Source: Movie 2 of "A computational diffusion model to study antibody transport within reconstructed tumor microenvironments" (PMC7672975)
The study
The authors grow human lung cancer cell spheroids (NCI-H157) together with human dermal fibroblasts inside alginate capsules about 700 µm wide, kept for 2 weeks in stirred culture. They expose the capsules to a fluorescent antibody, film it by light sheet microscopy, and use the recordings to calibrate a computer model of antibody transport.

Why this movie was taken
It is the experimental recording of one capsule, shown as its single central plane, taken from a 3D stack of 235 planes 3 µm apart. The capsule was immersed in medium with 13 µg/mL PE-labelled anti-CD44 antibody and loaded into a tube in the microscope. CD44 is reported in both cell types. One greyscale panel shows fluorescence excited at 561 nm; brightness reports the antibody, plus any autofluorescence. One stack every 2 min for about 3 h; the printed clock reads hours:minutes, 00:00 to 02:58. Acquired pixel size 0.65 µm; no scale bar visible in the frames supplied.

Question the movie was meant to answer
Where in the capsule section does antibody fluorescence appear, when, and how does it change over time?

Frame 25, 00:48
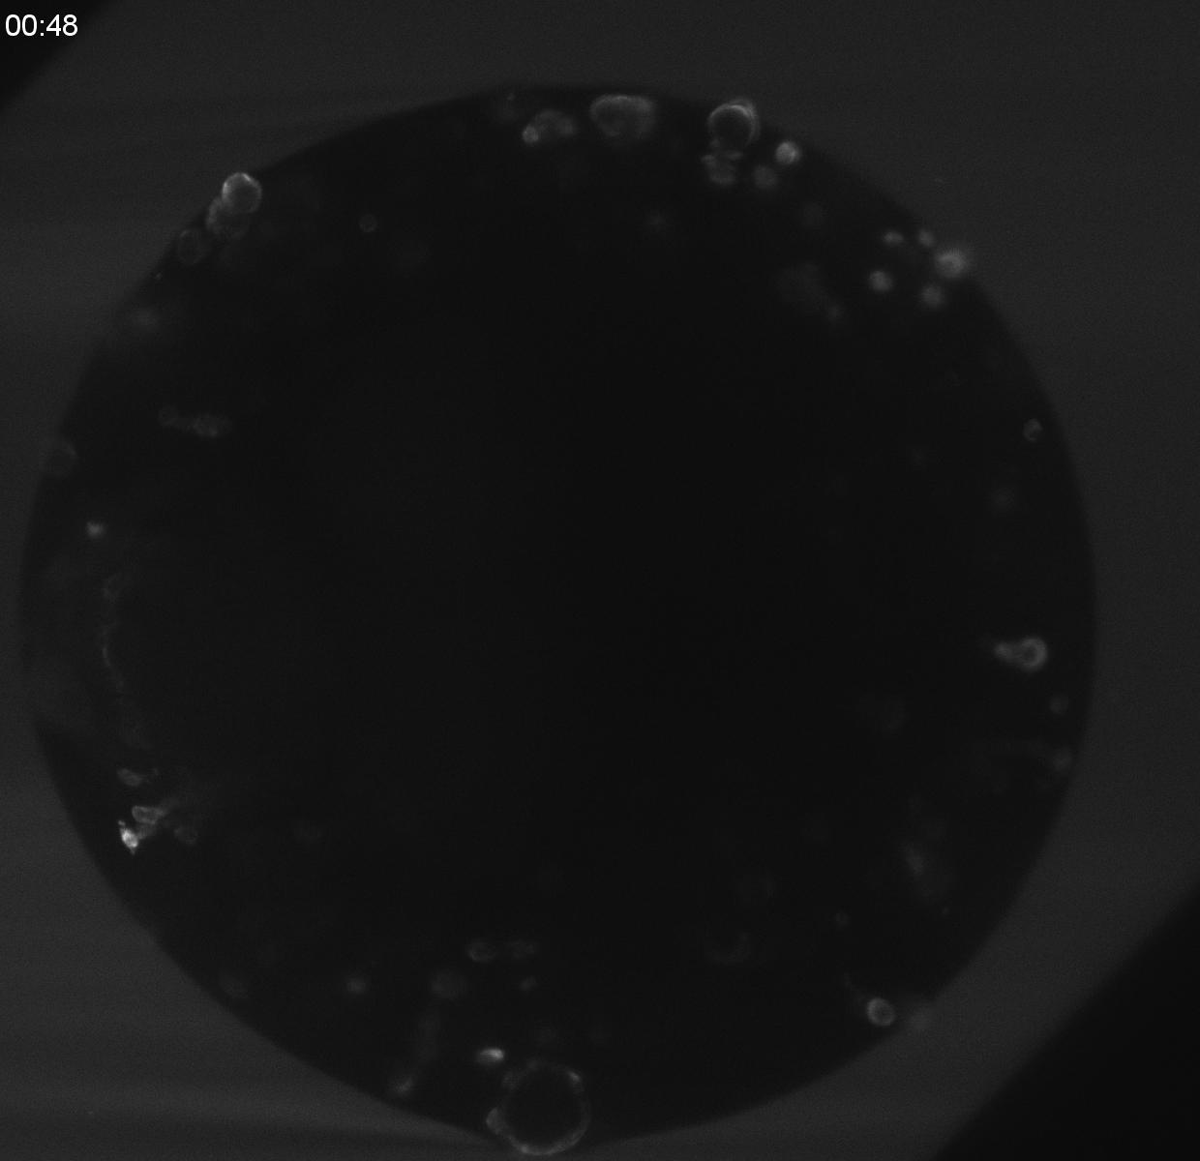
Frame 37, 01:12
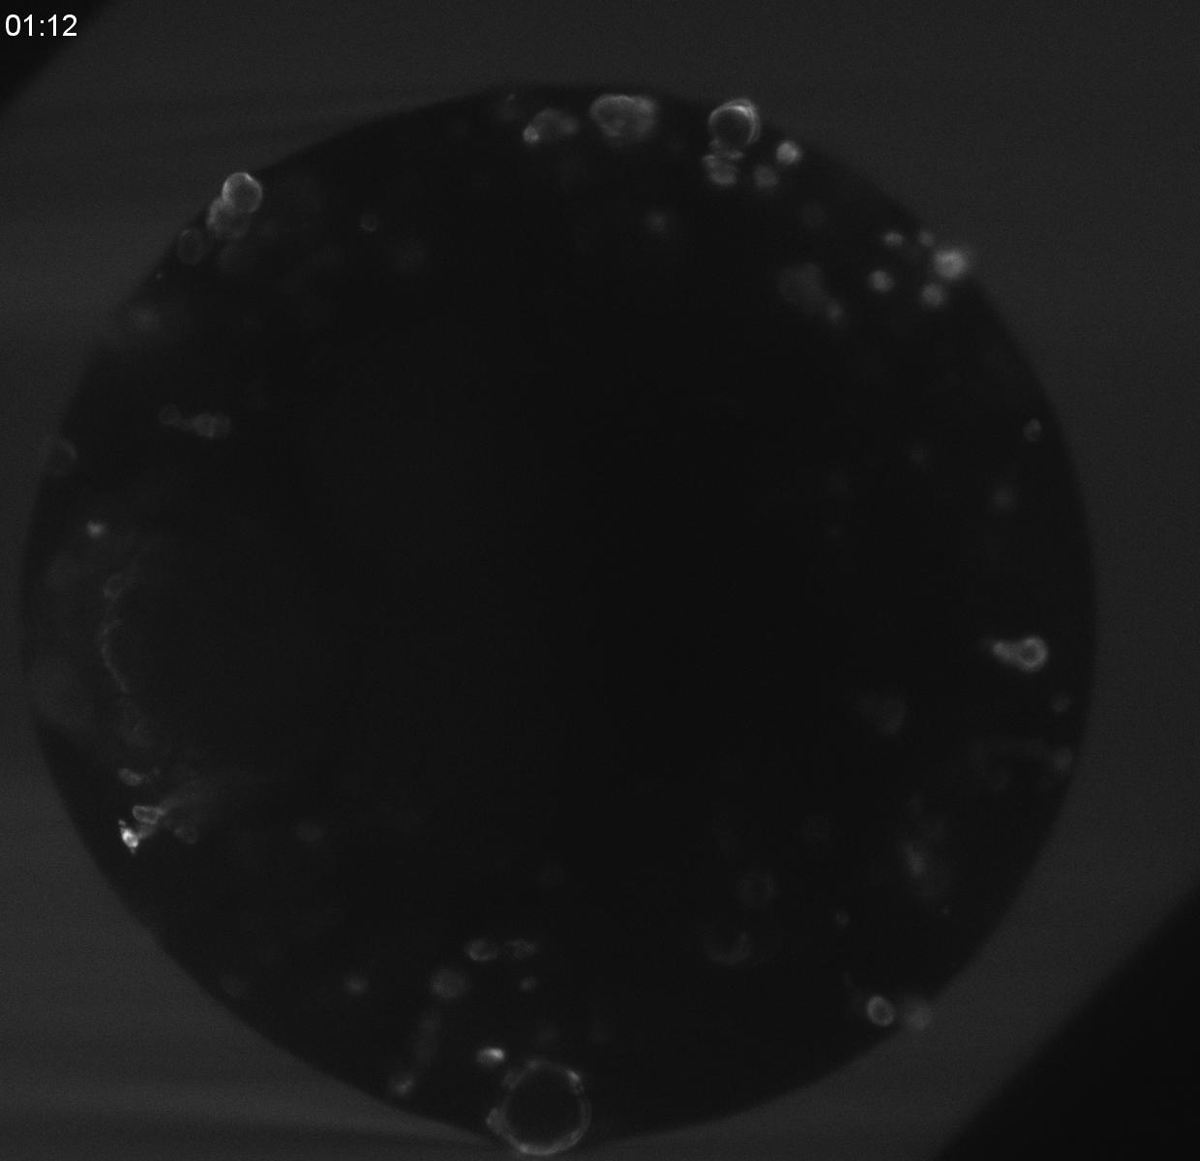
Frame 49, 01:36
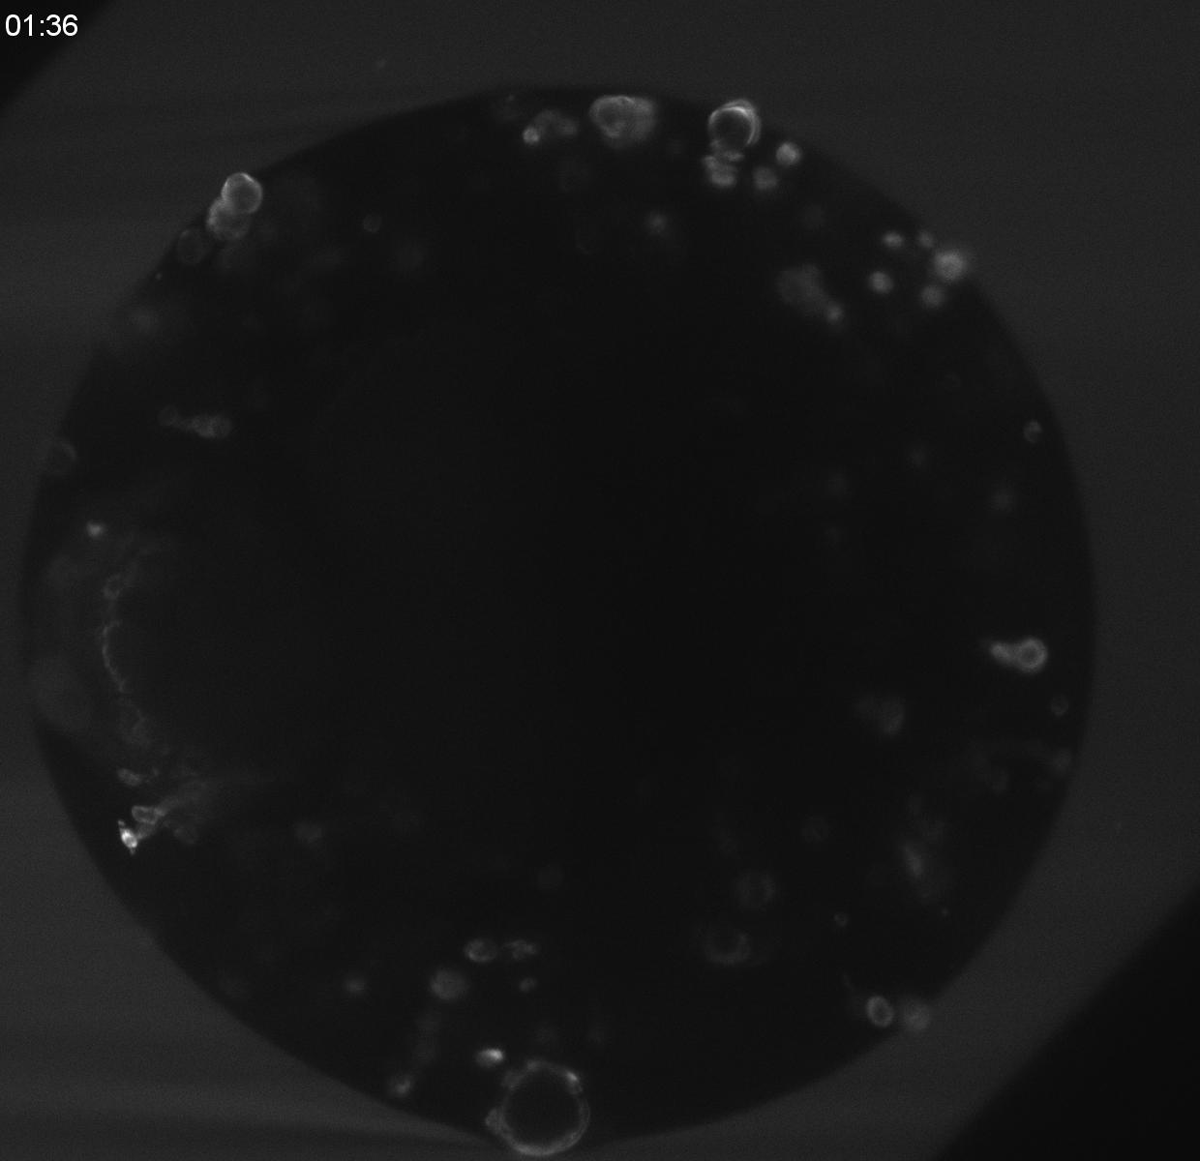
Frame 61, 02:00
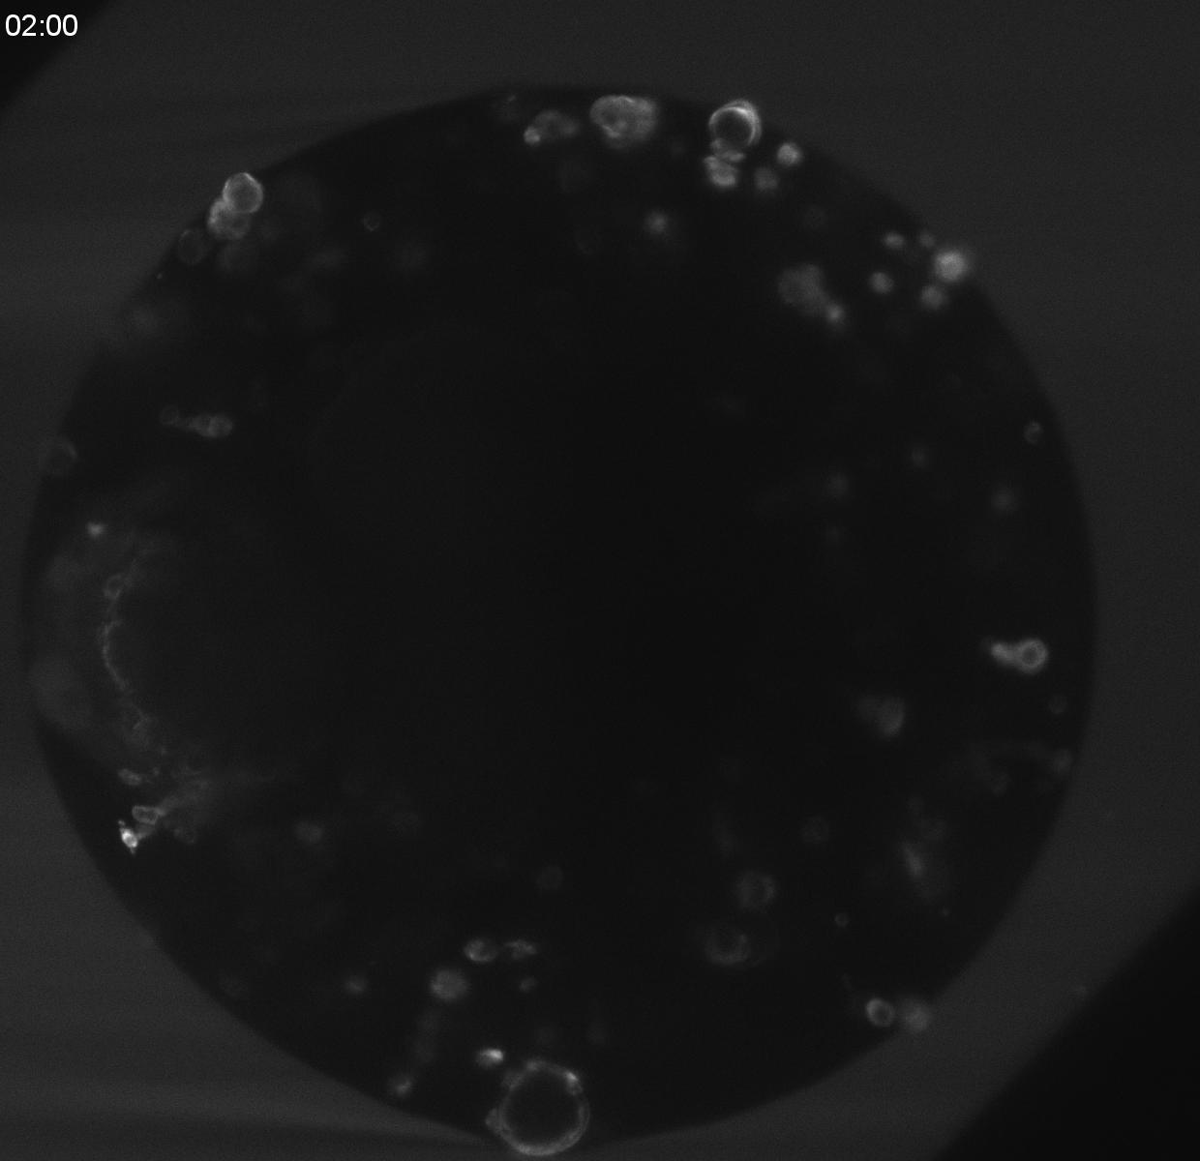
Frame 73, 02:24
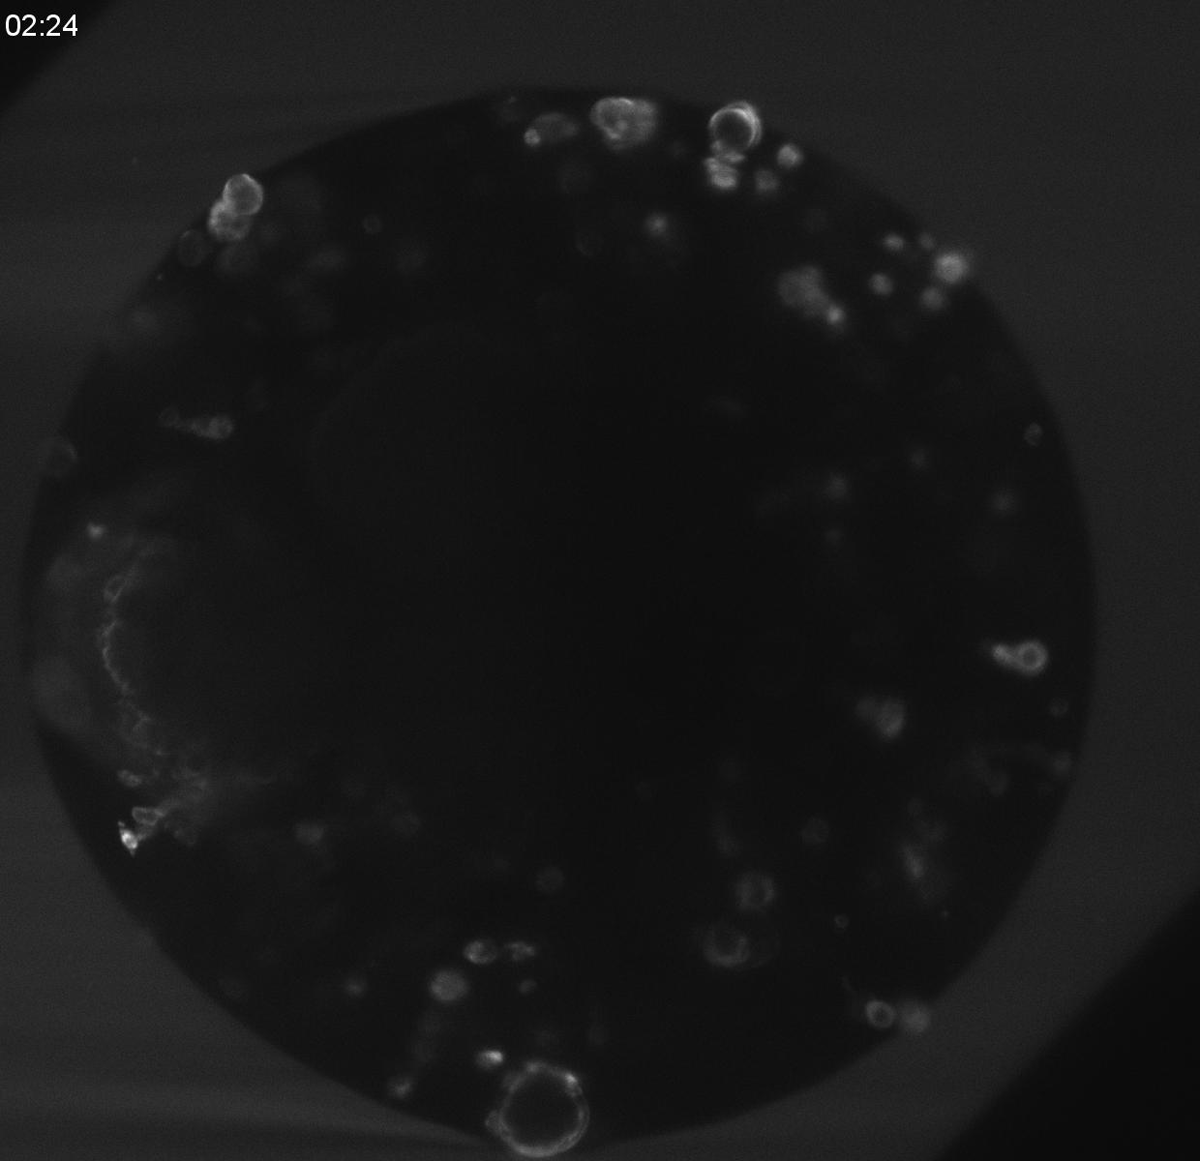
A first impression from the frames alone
A deeper single-cell-sized spot overtakes shallower single cells, against both the depth order and the size split. At 00:44–00:48 the tip spot is barely visible, while the spots between it and the capsule edge are already bright. By about 02:24 it matches or outshines the nearest of those rim-side spots, which have stopped gaining. A first-come diffusion order with equal receptors would let it catch up but not pass them. The notes' rule that single cells plateau while multicellular bodies gain is therefore incomplete. Depth, cell type, CD44 level or loss of signal from early-labelled cells could matter more than size. A fibroblast with high CD44, or a dying cell that takes up antibody, are both possible.

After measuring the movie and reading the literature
A deeper cell ends brighter than shallower neighbours
In one slice through a tumour-cell capsule, one cell-sized spot about 75-80 µm deep lights up late yet ends brighter than all 7 shallower spots compared, but when each position is judged at its brightest depth it clearly beats only 3 of those 7.

The test that would settle this, a z-summed trace of each cell, cannot be made from the files. The nearest substitute, the maximum projection of the same capsule, is mixed: the tip spot clearly beats 3 of 7 shallower positions, ties one and stays below three. Cell type, viability and CD44 level are not marked, so the cause is untested.

Within the single slice the reader saw correctly. The spot sits 75-80 µm inside the edge. At 44-48 min it is about 9-11 grey levels above background, when four of the compact spots between it and the edge are at 25-33. They flatten while the tip keeps accelerating. It passes five of the seven compared positions between 82 and 118 min, and the last two, at the rim, at about 158 min. Aperture and background choice do not change this. Constant width, no saturation and a steady medium exclude a simple focus or lamp effect.

The projection shows what the slice hides. The tip is cut at its brightest depth (116 against 113), and so is the rim cell G (95 against 94), which it passes. It also exceeds the upper limits for B and D. But spot C is really about 112 rather than 71, a tie, and the position of F reaches 163 rather than 59. E and H are also brighter, although other bodies overlap them. Part of the apparent overtaking is therefore where one plane cuts each cell.

The same caution applies to the whole section. Across 104 spots, half-time rises with depth (rho 0.67), and 30 of 177 eligible pairs show a deeper spot ending brighter. Only 9 of those 30 survive comparison with the partner's best depth. Among spots brightest in this plane, 1 of 5-7 pairs overtakes, and brightness falls with depth. Late overtaking is thus possible, not usual.

The best account is that depth sets arrival time, while a cell's capacity and the plane of section set its final brightness. A CD44-rich fibroblast, a dying cell or part of the touching cluster would look alike here. The claim that size alone is an incomplete rule rests on one cell-sized spot.

The source paper already plots the principle. Its cluster IV has the longest delay and the highest fitted maximum, and the authors report no clear trend with depth or size and suggest uneven antibody presentation. Later plots normalise the curves and hide final level. What is left is one extra example and a caution: brightness in one plane is not a cell's total antibody.

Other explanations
1. Plane-cut geometry alone. For: C's overtaking becomes a tie, F's reverses, and 21 of 30 surveyed overtakings do not survive. Against: G is cut at its brightest, and B and D upper limits are exceeded. About 0.2 as the sole cause; a shown contributor.
2. Dead or dying cell taking up antibody. For: compact, still gaining at 3 h. Against: smooth gain without a jump; no viability marker. About 0.2, untested; would be one form of high capacity.
3. High-CD44 fibroblast. For: two CD44-positive cell types, and the authors suggest uneven presentation. Against: no cell label, round outline. About 0.25 as the specific identity, untested.
4. Bleaching or signal loss in early cells. Against: B, C and F change by no more than 0.08 grey/min and the tip's gain is absolute. D falls about 14%, which only helps its own crossing. Under 0.05.
5. Focus or z drift of the tip. Against: constant FWHM, and projection agrees with plane. Under 0.03.
6. Part of a larger multicellular body. For: it touches a cluster. Against: nothing brighter above or below; dimmer attached tissue cannot be excluded. About 0.15, and it would spare the size rule.
7. Spill from the adjoining cluster. Against: the cluster peak beside it is dimmer (46 vs 87) with half the late slope (0.35 vs 0.69). Under 0.05.

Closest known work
Nearest, opened: PMC7672975, the source paper. Same: a deeper, later cluster reaches a higher maximum, with no trend by depth or size, and uneven antibody presentation is suggested. What is left as new: this one unanalysed spot, and the plane-versus-projection check.
- PMC4364906 (opened, passages): model in which receptor number per cell drives antibody-conjugate distribution. Same: receptor level matters beside diffusion. Differs: xenograft simulation, receptor number varied between runs.
- PMC1968697 (opened, passages): antibody uptake and depth over time in lung-cancer spheroids. Differs: sections, no live single-cell traces.
- PMC2851689 (opened, passages): CD44 staining of whole colon-cancer spheroids, all cells positive. Differs: fixed, no kinetics.
- PMC5571562, PMC3458050, PMC8879498 (search hits only, not opened): CD44-positive/negative fibroblasts and CD44-high/low subpopulations.

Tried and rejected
- Focus and drift: rejected.
- Saturation and medium change: none.
- Background choice: raw, net and integrated signals all give the crossings.
- First edge fit at frame 89: unreliable (radius 341 px); checked with a second fit (531 px, median residual 0.8 px).
- Projection tracker: B and H hopped to neighbours; values re-read at plane tracks.
- Overtaking as a common feature of the capsule: weakened. 30 of 177 pairs in the plane, 9 after the best-depth test, and 1 of 5-7 when both spots are brightest in this plane.
- Simulation as a negative control: unusable for this group.
- Literature: no live single-cell overtaking seen among the hits; not exhaustive.

